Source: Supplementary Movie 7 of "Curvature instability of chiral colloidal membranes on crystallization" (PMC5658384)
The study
The authors mix the filamentous virus M13KO7 (chiral, left-handed rods, 1.2 µm long and 6.6 nm wide) with the non-adsorbing polymer PEG 35k. The rods line up side by side into free-floating sheets one rod length thick. There are no cells. The authors change PEG concentration or temperature and follow the structure and shape of the sheets.

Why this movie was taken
It is one of a series in which single membranes are followed during cooling. In these experiments PEG is typically 22 mg/ml and temperature is lowered from 30 towards 15 °C, which raises the PEG osmotic pressure; the exact temperature at each frame is not given. The view is a single panel, apparently differential interference contrast (DIC) and face-on, with no fluorescent marker: grey shading reflects optical relief, not a label. The printed clock runs from 00:00 to 01:15, read as minutes:seconds, over 251 frames (about 0.3 s apart). Scale bar 10 µm.

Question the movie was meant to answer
Does the membrane's surface, outline or focus change during cooling, and if so, when and where?

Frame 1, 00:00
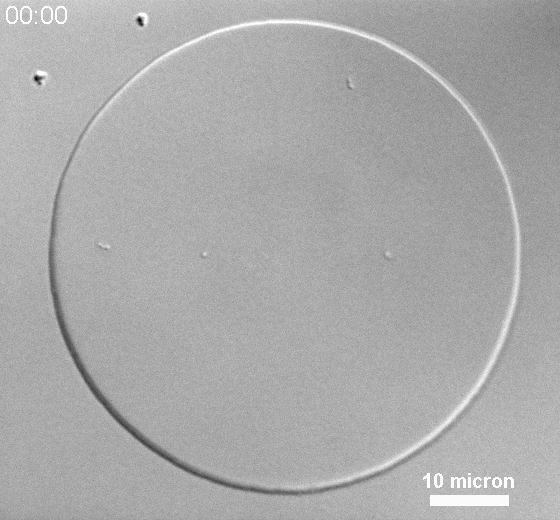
The system is a colloidal membrane: roughly micrometre-long M13KO7 rods standing side by side, probably along the viewing direction, in a sheet one rod thick. PEG does not bind the rods but is excluded from the gaps between them, so packing the rods together frees volume for the polymer, and its osmotic pressure holds the sheet together. Exposed edge costs free energy, and in related fd-virus membranes, which are two-dimensional fluids, this edge tension rounds the outline. Chirality opposes flat packing: the rods prefer to twist relative to their neighbours, but a layer of parallel rods cannot accommodate that, and in related membranes the twist is confined to the rim. Cooling will raise the osmotic pressure and probably alter chiral interactions too, testing whether rod packing, flatness and edge shape stay stable.

At 00:00 the membrane looks relaxed and flat. It is a nearly perfect disc about 60 µm across, its smooth rim unbroken by corners or protrusions, as expected for an edge-tension-dominated fluid. The interior has the same even shading as the surroundings, with no ridges or folds. The rim's light and dark sides come from DIC shear, not from different edge structures. A few small specks lie within the outline, probably aggregates or local defects. Molecular order and rod tilt are not resolved, so fluidity is an inference.

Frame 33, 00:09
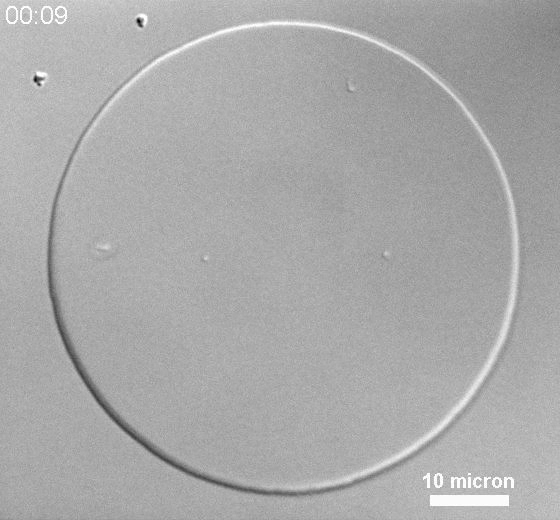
The membrane begins to reorganise locally while the rest stays relaxed. Around the elongated inclusion near the rim, a faint ring about 3 µm across appears from about 00:06 and is distinct by 00:09, so the rods beside this defect have probably changed packing, tilt or height. The other inclusions show no comparable ring, which argues against a change in focus across the sheet, although the inclusion itself moving out of the focal plane could also produce a halo.

A defect is a plausible starting point: it already disturbs rod alignment, lowering the barrier to a change favoured as rising osmotic pressure squeezes the rods together. The ring could be an early nucleus of a denser, more ordered phase, or a small dimple with twisted rods; DIC relief cannot distinguish them.

The disc keeps its diameter and smooth, round rim, so edge tension still sets the outline. If a new phase has nucleated, the ring should keep expanding.

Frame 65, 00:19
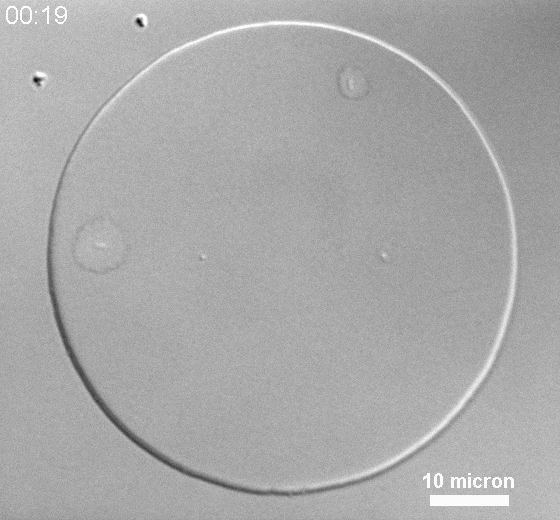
The membrane is converting outward from defects into a second state, as the nucleation reading predicted. The ring around the elongated inclusion keeps expanding, from about 3 to 7 µm across, and its front speeds up from roughly 0.1 µm/s at first to 0.2–0.3 µm/s by 00:19. From about 00:12–00:14 a second ring forms around the upper inclusion and reaches about 4 µm, also starting slowly. Because both rings grow while their inclusions stay visible at the centre, a defocus halo is now unlikely.

Separate, delayed starts suggest a first-order transition with a nucleation barrier that some defects lower: the two small specks still have no ring. Slow starts followed by faster growth would fit a drive to pack that rises as cooling continues, and a small domain may also be held back by the tension of its own boundary. Rods probably join at the front and lock from a fluid into a denser, perhaps crystalline packing. The slightly ragged fronts would fit a stiff, ordered domain better than a tension-rounded fluid one, but a change in rod tilt is not excluded. The membrane's outline stays essentially unchanged, so any compaction is too small or local to reshape it yet.

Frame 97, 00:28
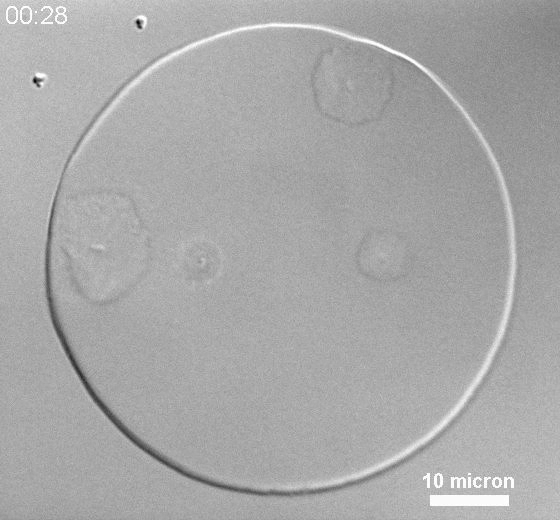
The second state now nucleates at every inclusion, and its fronts advance faster. The two small specks that had no domain begin to convert by about 00:22; their domains are now roughly 6 µm across. The oldest domain spans about 11 × 14 µm and the upper one about 10 µm, so fronts move at roughly 0.3–0.4 µm/s. Deeper cooling probably increases the drive to pack and lets weaker nucleation sites fire.

The oldest domain reaches the rim zone around 00:24–00:25, then becomes lumpy, angular and elongated along the edge. Nearby, the outline loses its even curvature, and a shallow dent forms beside the upper domain by 00:27–00:28. A denser, stiffer patch probably pulls on the rim and resists edge-tension rounding, especially if it cannot accommodate the rods' twist there.

One small domain is dark inside a bright halo, the reverse of the other three, which are lighter inside a dark boundary. Its rods or surface therefore seem displaced in the opposite sense, perhaps because this patch buckles or tilts the other way out of the plane; out-of-plane deformation remains possible alongside crystallisation.

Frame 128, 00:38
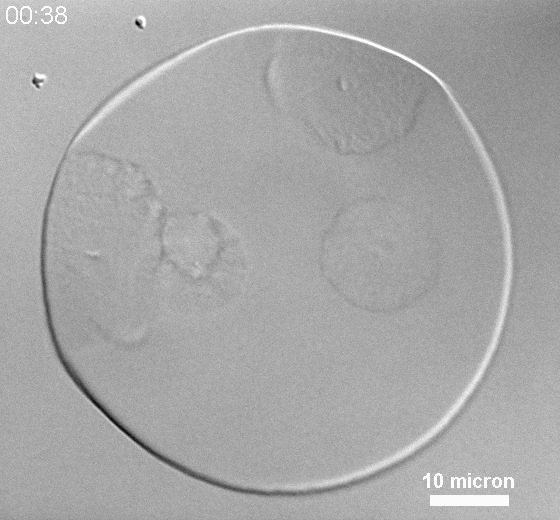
Conversion now reshapes the rim, because two domains have reached it. A corner forms wherever the boundary of one of these domains meets the edge. Below the oldest domain, which now occupies about 25 µm of rim, the corner slides about 6 µm along the edge with the advancing front; above it, a corner sharpens from 00:30–00:31 but stays almost in place. Beside the upper domain, now about 20 µm wide, a sharp corner forms on one side and a gentler one on the other. The earlier shallow dent was therefore transient. Corners that form at the boundaries suggest that converted and fluid edges carry different tensions or rod twist, though contraction strain may also contribute. Overall diameter barely changes.

The right-hand domain, clear of the rim, stays nearly circular and grows from about 6 to 15 µm, its front moving at roughly 0.4 µm/s. Growth is thus isotropic there, so raggedness alone does not indicate a crystal. Fine mottling within the two rim-contacting domains may be grains or wrinkles.

Around 00:33, as the neighbouring small domain meets the oldest one, a brighter, angular patch appears inside it on the contact side and expands to about 7 µm. The patch has the relief of the oldest domain rather than that of its own reversed surroundings, so this part of the small domain probably flips to match its neighbour's tilt or buckling direction, leaving a dark wall between the two senses; a second conversion is also possible.

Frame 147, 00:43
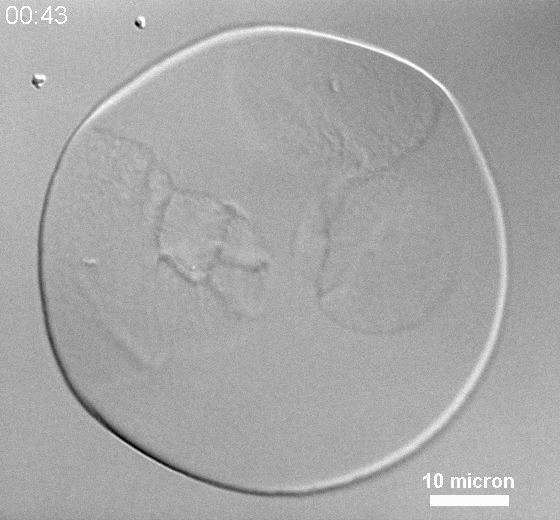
The converted domains now meet and divide internally, so the second state no longer grows as simple, separate discs. The right-hand domain enlarges from about 15 to 21 µm, its free fronts now near 0.5 µm/s, and reaches the upper domain by 00:43. From about 00:41–00:42, as the gap closes, a dark internal boundary appears on its side facing the membrane centre; it then sharpens into an angular line about 4 µm behind a fainter outer front. Isotropic growth has therefore ended there.

The patch in the other small domain gains a radial spur around 00:39–00:40 and splits into facets, together about 14 µm across. Crowding between neighbours may strain these domains, but it is not required: in a companion membrane of the same study, similar internal lines form within a single, isolated domain. The lines are therefore as likely to be folds or walls between oppositely tilted patches as boundaries between separately nucleated crystals; DIC cannot decide.

The oldest domain's lower front is a faint line extending on both sides of a stronger internal ridge near its tip. Its lower corner moves about 4 µm along the rim with this front, whereas its upper corner shifts only 1–2 µm and stays sharp. Next to the converted edge, the unconverted upper rim becomes broader and softer, probably because it tilts or lifts out of plane. Membrane diameter stays nearly unchanged, so large-scale collapse has not begun.

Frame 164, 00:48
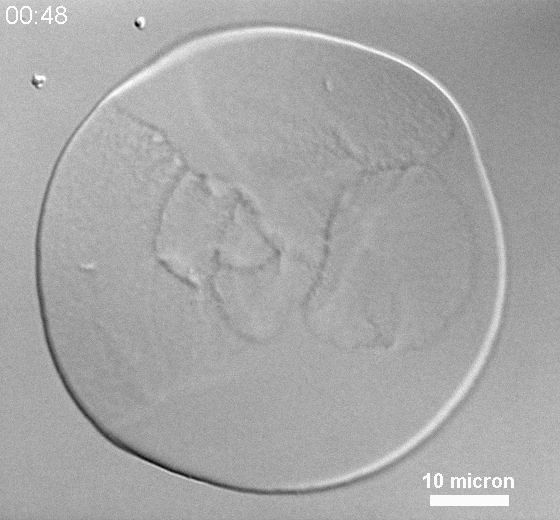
The converted domains now join into a patchwork whose seams stay visible. By 00:46–00:47 the right-hand and faceted domains bridge the last gap near the centre, while a rough, dark seam sharpens where the upper and right-hand domains abut. Coalescing fluid domains would be expected to lose such boundaries and round up, so their nearly fixed positions favour locked, mismatched rod arrays, probably crystalline. Folding along seams remains possible.

The right-hand domain's free fronts now advance at about 0.5–0.6 µm/s, faster than before, which fits a drive to pack that is still rising. A new angular spur forms at its lower front around 00:46–00:48. The oldest domain's faint lower front extends on both sides of its internal ridge and moves with the ridge tip.

The oldest domain's upper corner slides about 5 µm along the rim and becomes blunter. Between it and the upper domain, the shrinking unconverted stretch flattens until it is almost straight, and its edge looks broad and soft, suggesting stress, out-of-plane tilt or unequal edge tension. Membrane diameter barely changes.

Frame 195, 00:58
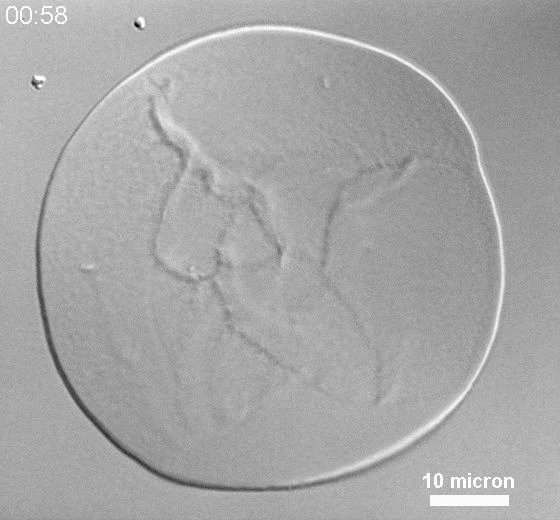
The remaining fluid gaps around the upper half of the membrane close, and the converted domains now press against each other there. By 00:51–00:53 the oldest and upper domains have met; their faint boundary sharpens into a strong ridge, forks near the rim by 00:56–00:58, and the flattened stretch of edge beside it rounds out. The right-hand domain reaches the rim by about 00:53, leaving a shallow notch where it meets the upper domain. The upper and right-hand rims also narrow and sharpen as they convert, so the soft, broad edge belonged to the fluid state there.

The stronger relief along the ridge suggests that mismatch or contraction is concentrated there, perhaps by buckling, while the mottling in the upper domain fades, as if smaller wrinkles or grains relax.

Not every seam is fixed: between about 00:53 and 00:55 the lower seam between the central and right-hand domains fades, and a new line links its surviving part to the spur. Rods in that sector have probably realigned with the central domain, as in grain-boundary migration, although a fold could also relocate.

The spur tip advances at about 0.7 µm/s, again faster than the fronts before it, probably because of deeper cooling. The lower rim's corner advances with the oldest domain, while overall diameter barely changes.

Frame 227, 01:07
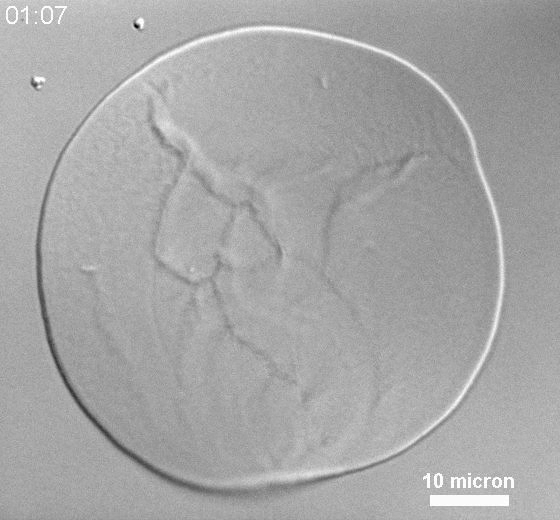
The last fluid region, along the lower rim, is shrinking as converted domains close in from both sides and may be gone by 01:07. The spur tip between the central and right-hand domains advances at about 0.8 µm/s until 01:03, then loses definition near the rim. A corner where the right-hand front meets the edge moves faster, about 1.5 µm/s from 00:59 to 01:03, partly because the front meets the rim obliquely. Corners approaching from both sides support unequal edge properties in converted and fluid membrane.

The lower edge flattens between them, and from about 01:04 its rim becomes broad, bright and blurred while other edges stay sharp. This probably means local lifting or curling out of plane, as the last soft sector absorbs mismatch or contraction; a thicker edge is also possible.

Behind the fronts, the oldest–central seam lengthens and faint streaks fan toward the lower rim, perhaps as grains or folds. The central facets become straighter-sided, suggesting continued local realignment. Width and the upper-right notch barely change.

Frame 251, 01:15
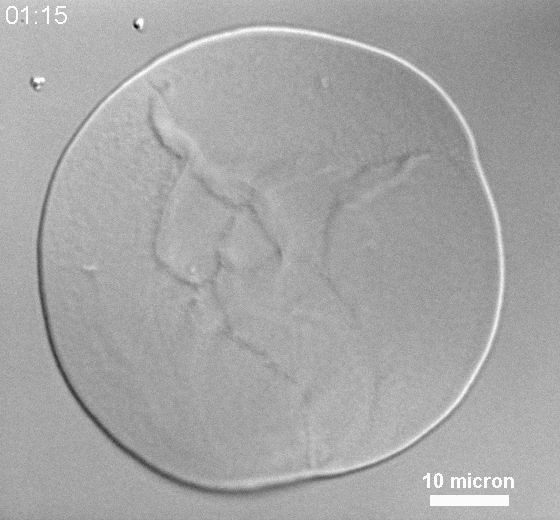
The membrane finishes converting and settles into a patchwork of locked domains. A small wedge along the lower rim was probably still fluid at 01:07, since boundaries there still converge on the edge at 01:09. It closes by about 01:10–01:11, leaving a nearly straight seam, roughly 9 µm long, that joins the older central seam to the rim and persists to 01:15.

As the wedge closes, the blurred lower rim sharpens again but only partly: at 01:15 part of it is still softer than before the blur began. The presumed lifting was therefore mostly transient, with some out-of-plane bend probably left behind. A shallow bend in the outline also remains beside the new seam. The streaks fanning toward the lower rim fade while the main ridges and central facets hold their positions, so weak wrinkles or small misorientations relax but large mismatches stay trapped.

Edge tension no longer restores the disc: the upper-right notch and flattened lower edge remain, although slow rounding is not excluded. This favours a solid, probably polycrystalline membrane, but DIC cannot show the rod lattice or separate grain boundaries from folds. Width barely changes.

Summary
The membrane is a one-rod-thick sheet of M13KO7 held together by PEG exclusion from the gaps between rods. At 00:00 it is a flat, smooth disc about 60 µm across, consistent with a fluid rounded by edge tension. During cooling it converts into a second state. The study describes this movie as crystallisation from four nucleation centres with domain walls trapped in the sheet, and its labelled-rod movie shows rods that diffuse in the fluid but hold still inside the solid.

Conversion starts at inclusions: one by 00:06, a second around 00:12–00:14 and the two small specks by 00:22. Staggered starts suggest a nucleation barrier that defects lower. Fronts speed up from about 0.1 to 0.4 µm/s by 00:28 and to 0.6–0.8 µm/s late on, probably as the drive to pack grows; a companion membrane labelled 15 °C grew at a nearly constant 1.2–1.3 µm/s for most of its growth. Domains reach the rim from about 00:24 and create corners, some of which travel with the fronts. They collide from about 00:33, leaving seams rather than fusing smoothly.

The upper gap closes by 00:53 and the last lower wedge by about 01:10–01:11. At 01:15 the membrane is a patchwork with a notch and a flattened edge that edge tension has not erased. Mean diameter falls by only about 0.5%, so net lateral contraction is small, although the outline is no longer round (about 58–61 µm across, depending on direction).

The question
Yes: surface and outline clearly change, and focus changes locally. The surface changes first, from about 00:06 at inclusions (00:19), with internal walls from about 00:33 and seams between domains from about 00:42 (00:43, 00:58). The outline departs from a circle after domains reach the rim, around 00:24–00:28; the frames at 00:43, 00:58 and 01:15 show corners, then a lasting notch and bend. Several still-fluid rim stretches broaden and soften from about 00:36–00:43 and sharpen on conversion; the lower rim blurs most, around 01:04–01:07, then recovers only partly. This probably reflects tilting or lifting out of plane.

DIC cannot show the lattice, measure height or separate grain boundaries from folds. The relief is not a direct readout of density: a nearly achiral companion membrane crystallises without comparable ridges, so chirality probably drives the out-of-plane relief seen here. A companion membrane that solidified at 15 °C melted again at 30 °C, which supports temperature as the cause, but without frame temperatures the transition point in this movie is unknown.

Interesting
1. The membrane rotates counterclockwise by roughly 6°, mostly between 00:28 and 00:58, then nearly stops: its inclusions shift by about 2–3 µm, partly through a common drift, while the outside particles move about 0.5 µm. The four inclusions show almost no net convergence, which argues against uniform contraction as the cause. Chiral rods releasing twist could drive it, but flow could too. I am fairly sure of the motion and unsure of the cause. Track many membranes and compare opposite-handed or weakly chiral viruses.

2. At several fixed points on the rim, the edge broadens by about 10–50% while still fluid and narrows once it converts, so DIC shear direction alone does not explain it. The lower-left rim instead sharpens while still fluid, so fluid sectors may tilt in different directions. Confidence is moderate to good for the change and moderate for the tilt. Test with confocal z-stacks and polarisation imaging of rod tilt.

3. One domain has reversed relief until it touches its neighbour, where a patch flips (00:33–00:38), and some seams later fade or relocate (00:53–00:55) while others sharpen into ridges. Domains may buckle or tilt up or down, with walls wherever the senses differ; small mismatches may anneal and large ones stay trapped. A single-nucleus companion forms a similar ridge network that largely vanishes when the solid fills the sheet, so not all lines are grain boundaries. Confidence is moderate to low. Tracking labelled rods, mapping height and rewarming would distinguish grain-boundary migration from moving folds.

